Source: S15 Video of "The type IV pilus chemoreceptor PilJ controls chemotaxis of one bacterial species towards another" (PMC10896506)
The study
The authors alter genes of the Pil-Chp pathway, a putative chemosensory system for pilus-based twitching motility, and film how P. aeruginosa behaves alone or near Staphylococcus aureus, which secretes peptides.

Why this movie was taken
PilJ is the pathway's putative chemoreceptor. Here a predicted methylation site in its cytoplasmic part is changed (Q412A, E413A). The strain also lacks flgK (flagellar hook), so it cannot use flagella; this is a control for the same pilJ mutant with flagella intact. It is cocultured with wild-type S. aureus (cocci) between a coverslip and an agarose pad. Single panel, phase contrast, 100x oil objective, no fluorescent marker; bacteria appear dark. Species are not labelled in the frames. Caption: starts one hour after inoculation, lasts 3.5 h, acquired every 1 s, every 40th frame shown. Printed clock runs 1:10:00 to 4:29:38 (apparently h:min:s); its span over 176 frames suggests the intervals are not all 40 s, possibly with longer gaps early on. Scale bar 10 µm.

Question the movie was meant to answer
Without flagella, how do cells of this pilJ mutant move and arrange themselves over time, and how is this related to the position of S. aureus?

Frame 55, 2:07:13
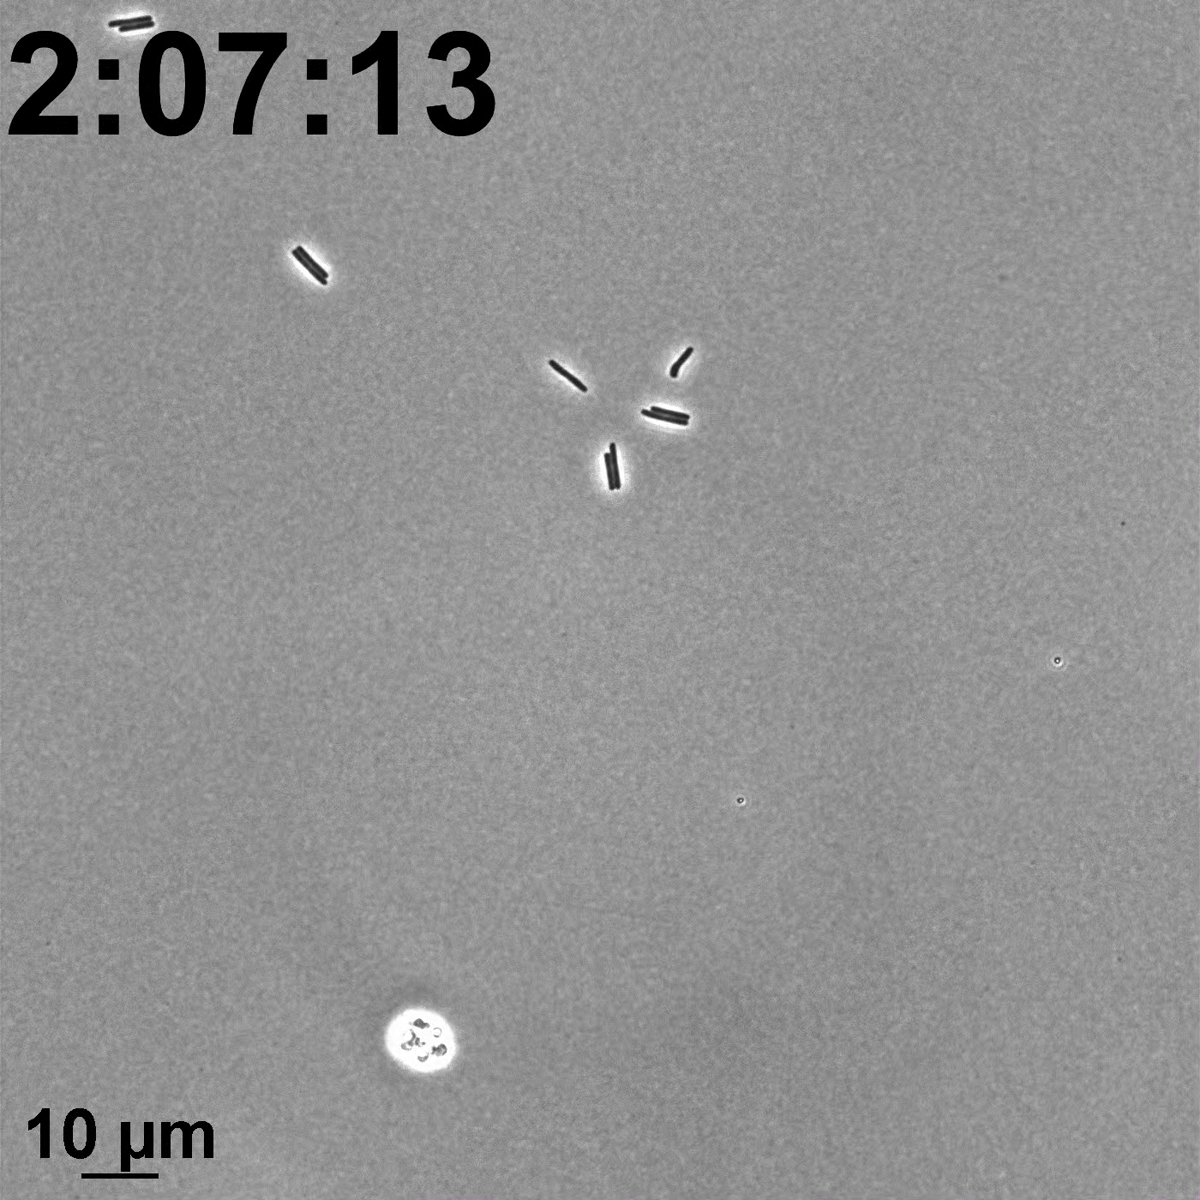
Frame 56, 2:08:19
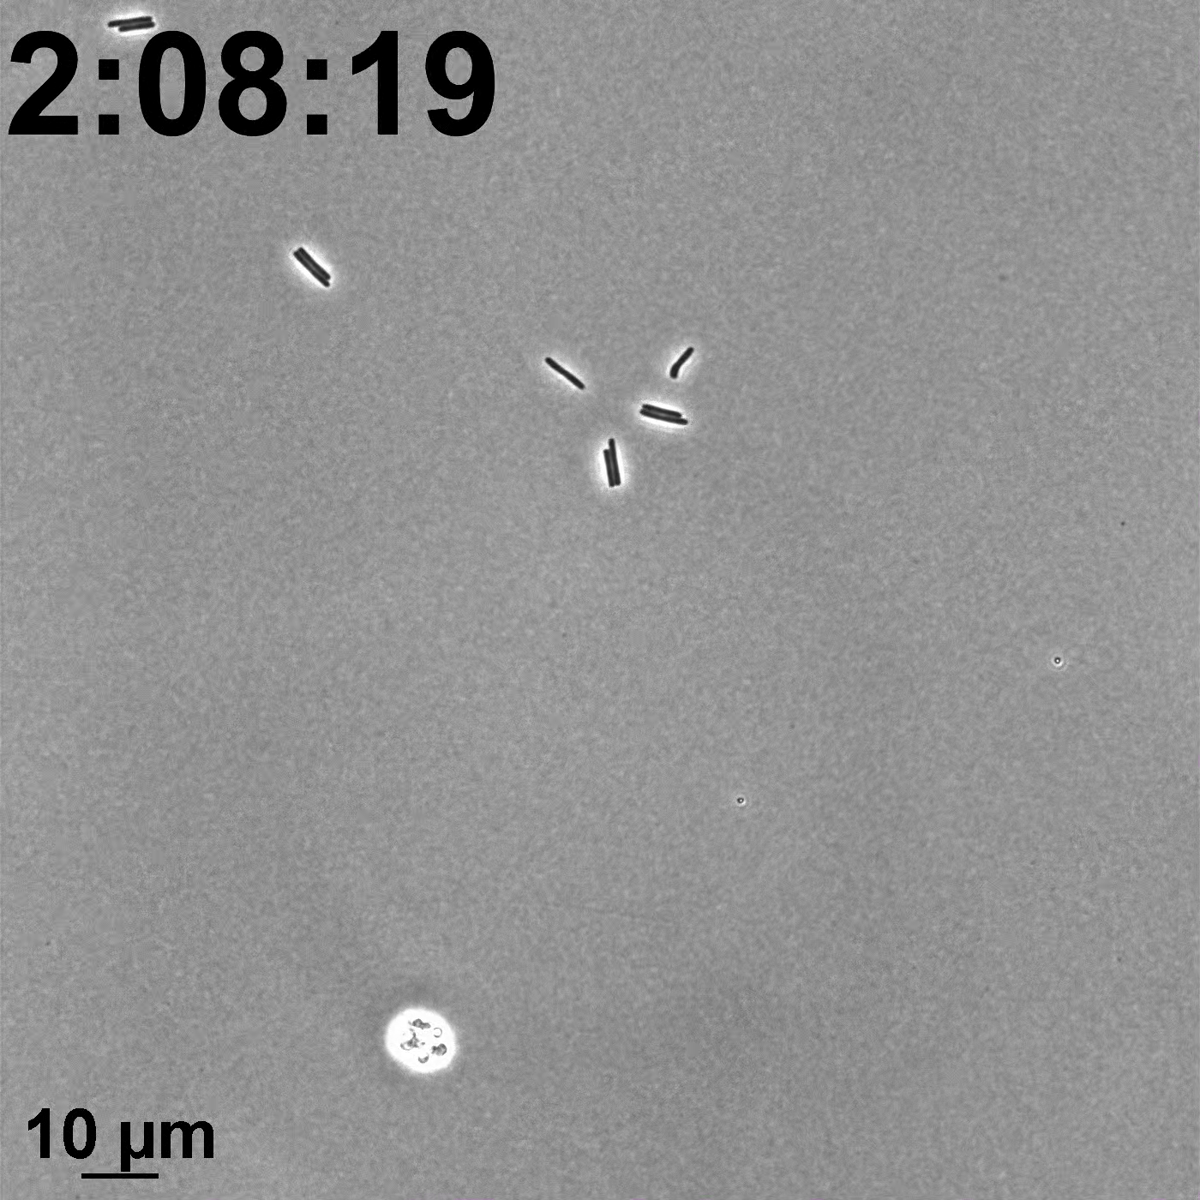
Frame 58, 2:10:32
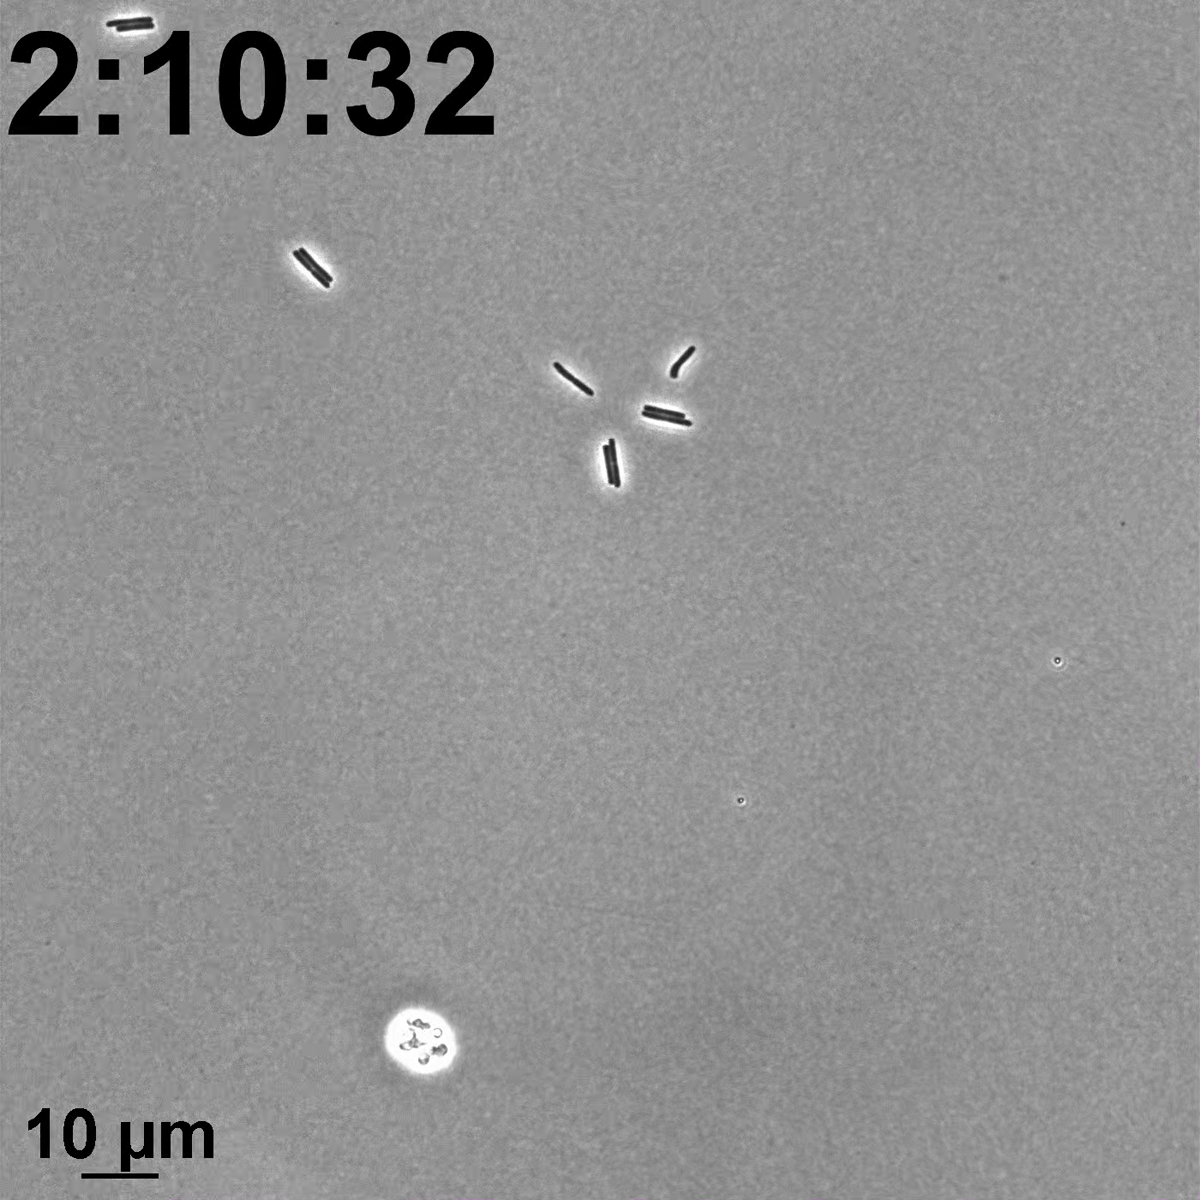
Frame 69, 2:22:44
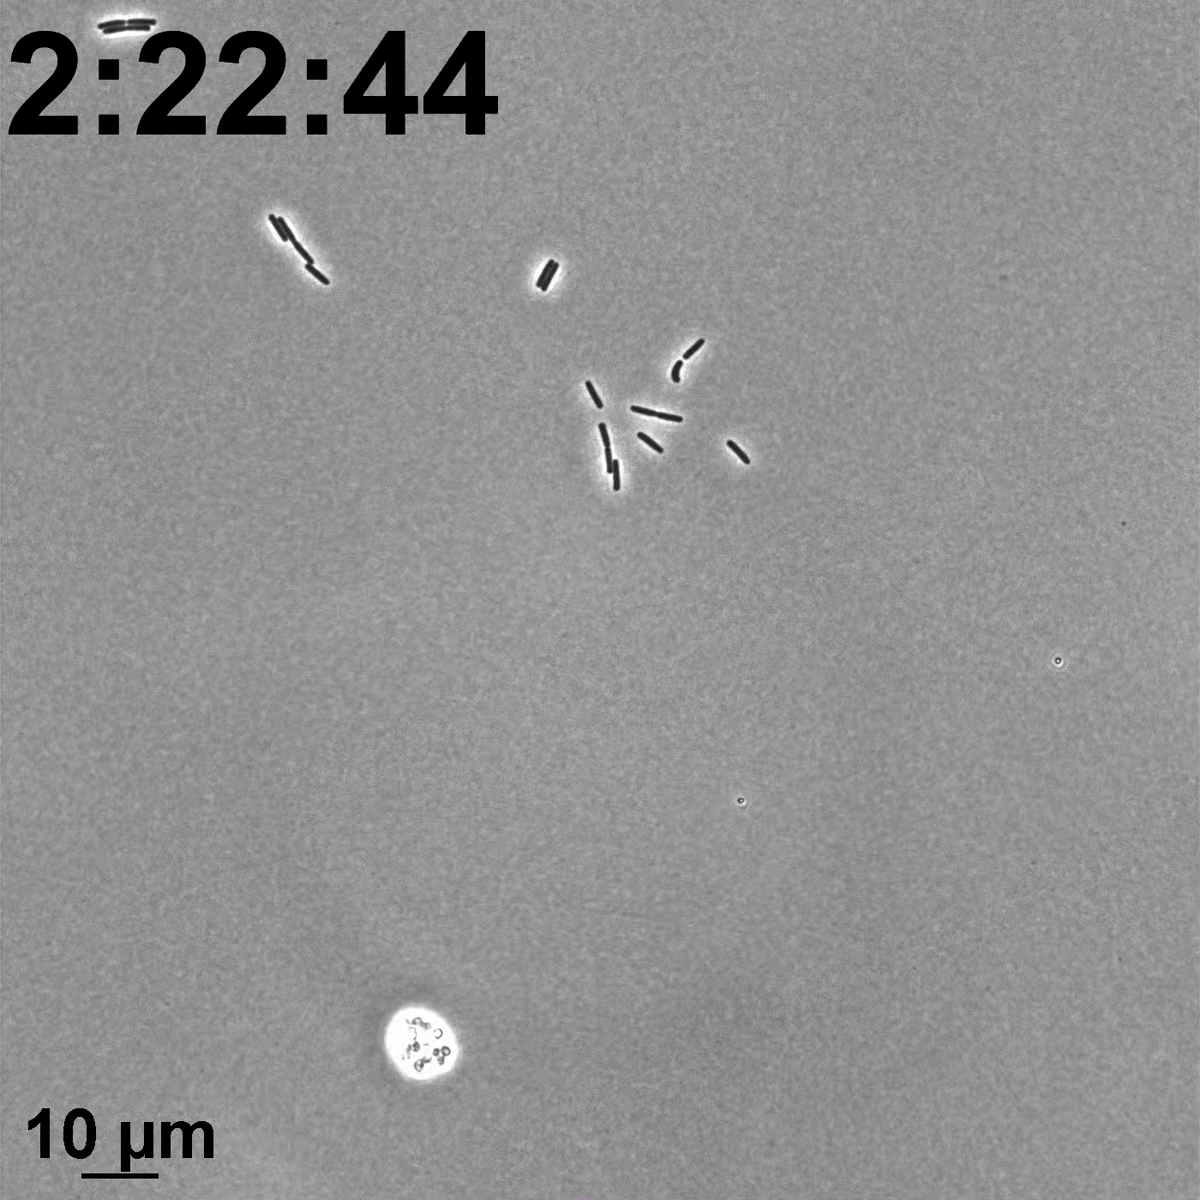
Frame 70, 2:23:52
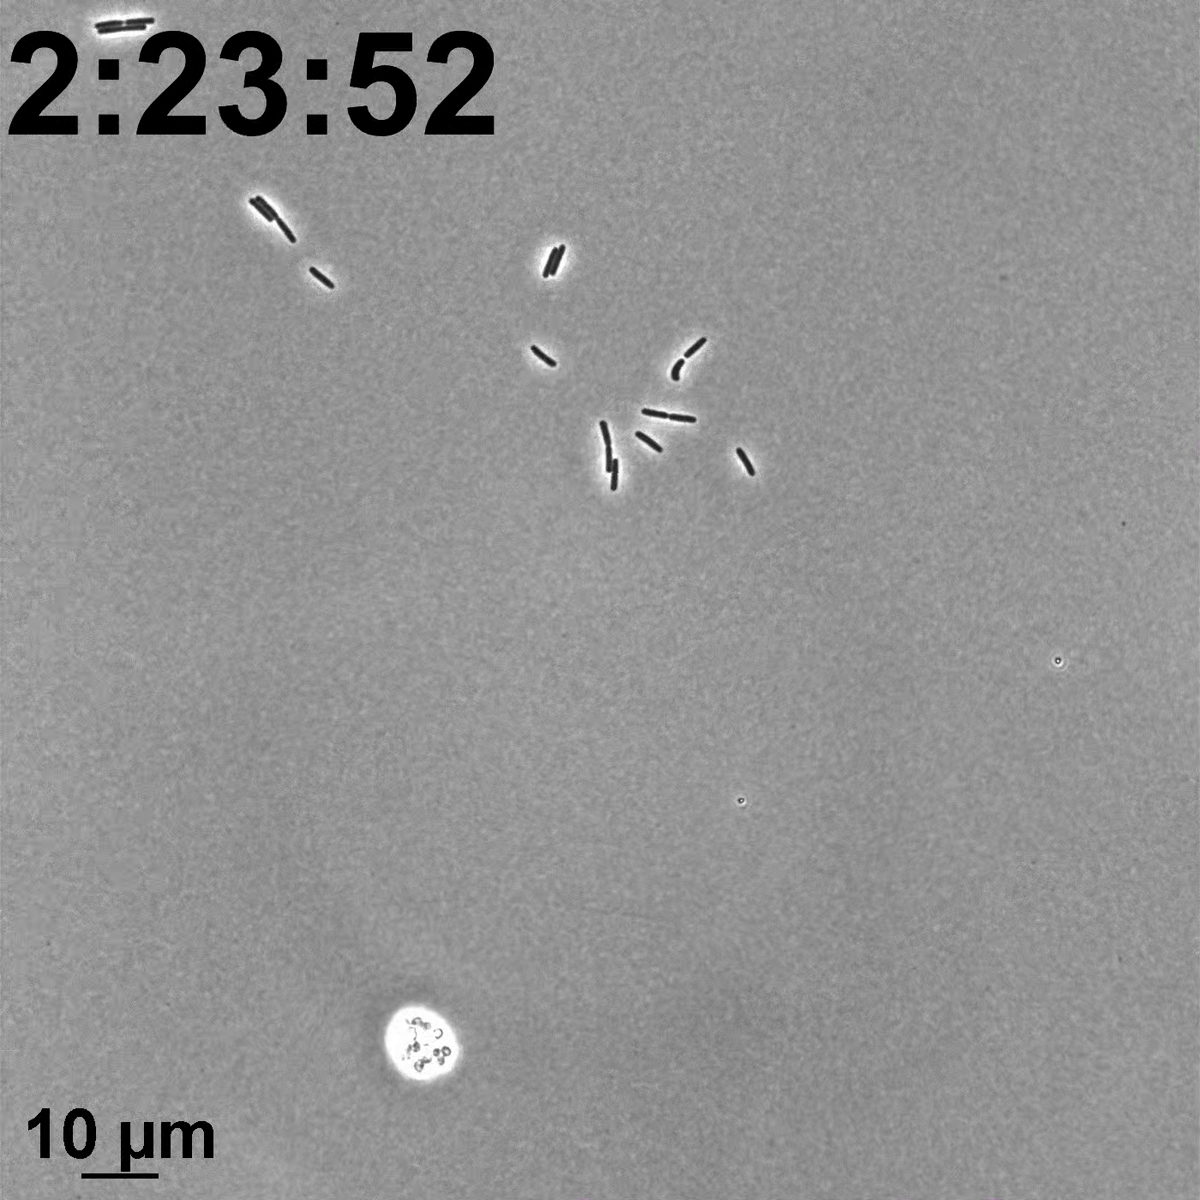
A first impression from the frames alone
Many twitching paths bend clockwise as seen in the image, so twitching may have a built-in handedness. The contact sheets suggest that most slow movers rotate their long axis clockwise as they travel. Examples are the far pair (about 1:47-2:19), the paired daughters (2:19-2:36), two pairs (2:25-2:53), the contacting pair (3:05-3:17), the second approaching pair (3:11-3:29), the large raft as it leaves (3:17-3:29), the lone rod's looping path (3:23-3:47) and the rod that lodges at the colony (3:56-4:05). There are counterexamples: the splayed raft turns counterclockwise from 3:56 to 4:00, and a knobbed rod does so from 3:56 to 4:06. The notes treat each curve separately. A handed retraction or body rotation against the glass is my inference. It matters for the question, because built-in curvature could make a rod appear to steer toward S. aureus and then veer past it without any sensing.

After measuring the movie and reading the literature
Crawling bacteria curve equally left and right
Ten listed bacteria or groups do curve clockwise, but of all 93 movers tracked in this film 43 turned clockwise and 50 counterclockwise, so the crawling shows no strong built-in handedness.

Type IV pili pull a cell forward from its leading pole. If retraction or body rolling were handed, every cell on the glass would tend to curve the same way, and a cell could appear to steer at S. aureus without sensing it. The first reader suspected this because many paths in this pilJ mutant movie bend clockwise.

The listed examples are real: all ten tracks that I matched rotate clockwise, by 38 to 199 degrees. But the list is a selection. Of 93 movers, 43 turned clockwise and 50 counterclockwise, mean +1.5 degrees with an interval across zero. Single rods, pairs and rafts agree. Strong counterclockwise movers, up to -153 degrees, are absent from the list. The impression has a source: 11 of 16 long early journeys are clockwise, against 9 of 23 later ones; neither departs significantly from chance (p=0.064 and 0.092).

A bias of 1 deg/um added to the same tracks is detectable; 0.5 is not. The listed curves turn at about 1-5 deg/um. The flagellated parent mutant (S14) gives 101 against 107, rate zero [-0.40, 0.38]. Four other movies show no overall bias but have only 10-25 movers each. No wild type was measured, so the null is for this mutant, and a weak bias is not excluded.

Nor do cells clearly turn toward the colony: 50 of 93, +5.1 degrees per track, interval across zero, though tracks beyond 60 um lean that way.

What remains is that an individual holds its turning sense: first- and second-half rotation correlate at 0.59 here and 0.38 in S14, though not in two small movies. In single rods, body bend predicts the next turn with a slope near one, as for a rod sliding along its own arc; the sign agrees in 71% of 932 steps, and shuffling removes the link. The bend has no preferred side (80 against 90 tracks). Cause is untested: bend after a turn correlates at least as well as bend before it, and the reversal test failed. Pair stagger explains almost nothing.

The source paper mentions wide loops for a different pilJ mutant, but I found no measured turning sense. The nearest opened paper shows truly right-handed, bend-linked gliding in filamentous cyanobacteria; these cells do not show it. The proposed handedness is best read as selection from a balanced population. The practical warning survives in weaker form (inference): persistent curves of either sense can look like approach and veering, so single curved approaches are poor evidence of sensing.

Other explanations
1. Built-in handed retraction or body rotation (first reader). For: 10 of 10 listed tracks CW. Against: 43/50 in S15, 101/107 in S14; singles, pairs and rafts all null; a 1 deg/um bias would have been detected. At the strength of the listed curves: about 3-5%. A weaker bias, up to about 0.4 deg/um in S14 or 0.7 in S15, is not excluded.
2. Turning toward S. aureus. For: beyond 60 um, +8.1 deg per track toward the colony [0.5, 15.4]. Against: overall 50 of 93 toward, +5.1 deg [-1.9, 12.3]; 30-60 um -8.9 [-26.8, 9.8]; early tracks 19 of 37, +1.6 [-9.0, 12.2]. Uncorrected subset. 5-10% as a contributor.
3. Early-only or pair-only handedness. For: 11/5, p=0.064; S15 pairs +0.60 deg/um. Against: chosen after seeing the data; late long movers lean the other way; 78 pairs in other movies 40/38, -0.00 [-0.62, 0.61]. 5%.
4. Image drift or rotation. Dust moves a few px and non-movers rotate -0.7 deg [-3.9, 2.4]. <1%.
5. Pair stagger sets the turn. r=-0.08 [-0.15, -0.02]: not zero, but explains under 1% of the variance.

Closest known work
Nearest: PMC12956854 (matched passages read): filamentous cyanobacteria (Lyngbya) bend and glide to the right on dry agar, with proposed clockwise-skewed type IV pili; curvature is at first kept on reversal. Same: body bend goes with path curvature in a surface mover. Differs: truly handed long filaments; here bend and turning side are balanced in short rods. Left as new: only the side-balanced bend-turn correlation in P. aeruginosa single rods, of unknown cause.
Searched inside by keyword: PMC11125545 (twitching model, persistent crawling, no handedness in matches); PMC5385500 and PMC11371657, no match for curvature terms; PMC12632253 (review by the source group, no handed turning in matches).
Not opened (abstract only): PMC4263163, slingshot motion; PMC13056149, diatoms modulate path curvature through contact sites.

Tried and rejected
Path-turn angle instead of body axis: same null, 42/51. Splits by singles/pairs/rafts, distance and start time: none significant in S15. S13 rafts 1/7 CCW-leaning with mean -14.9 [-25.4, -4.4], S16 long movers 3/1 CW-leaning with mean +77.9 [9.7, 182.8]: small, opposite subsets, treated as noise. Non-movers lean CCW by sign count (restricted rotation 16/36, p=0.008; path turn 6/46); zeros were counted as CCW, which I think explains it but did not recount; mean rotation is near zero. Bend with heading ignored gives a weak negative correlation, r=-0.15 [-0.27, -0.04] pooled, which I cannot explain. Even/odd persistence absent in S10 (-0.16) and S13 (0.09). Toward-colony rotation weak and inconsistent. Pair stagger negligible. Reversal test unusable: 289 steps mix true reversals with axis wraps, r=-0.01. Tracks break at divisions and contacts, and sibling tracks are not independent, so true intervals are wider.

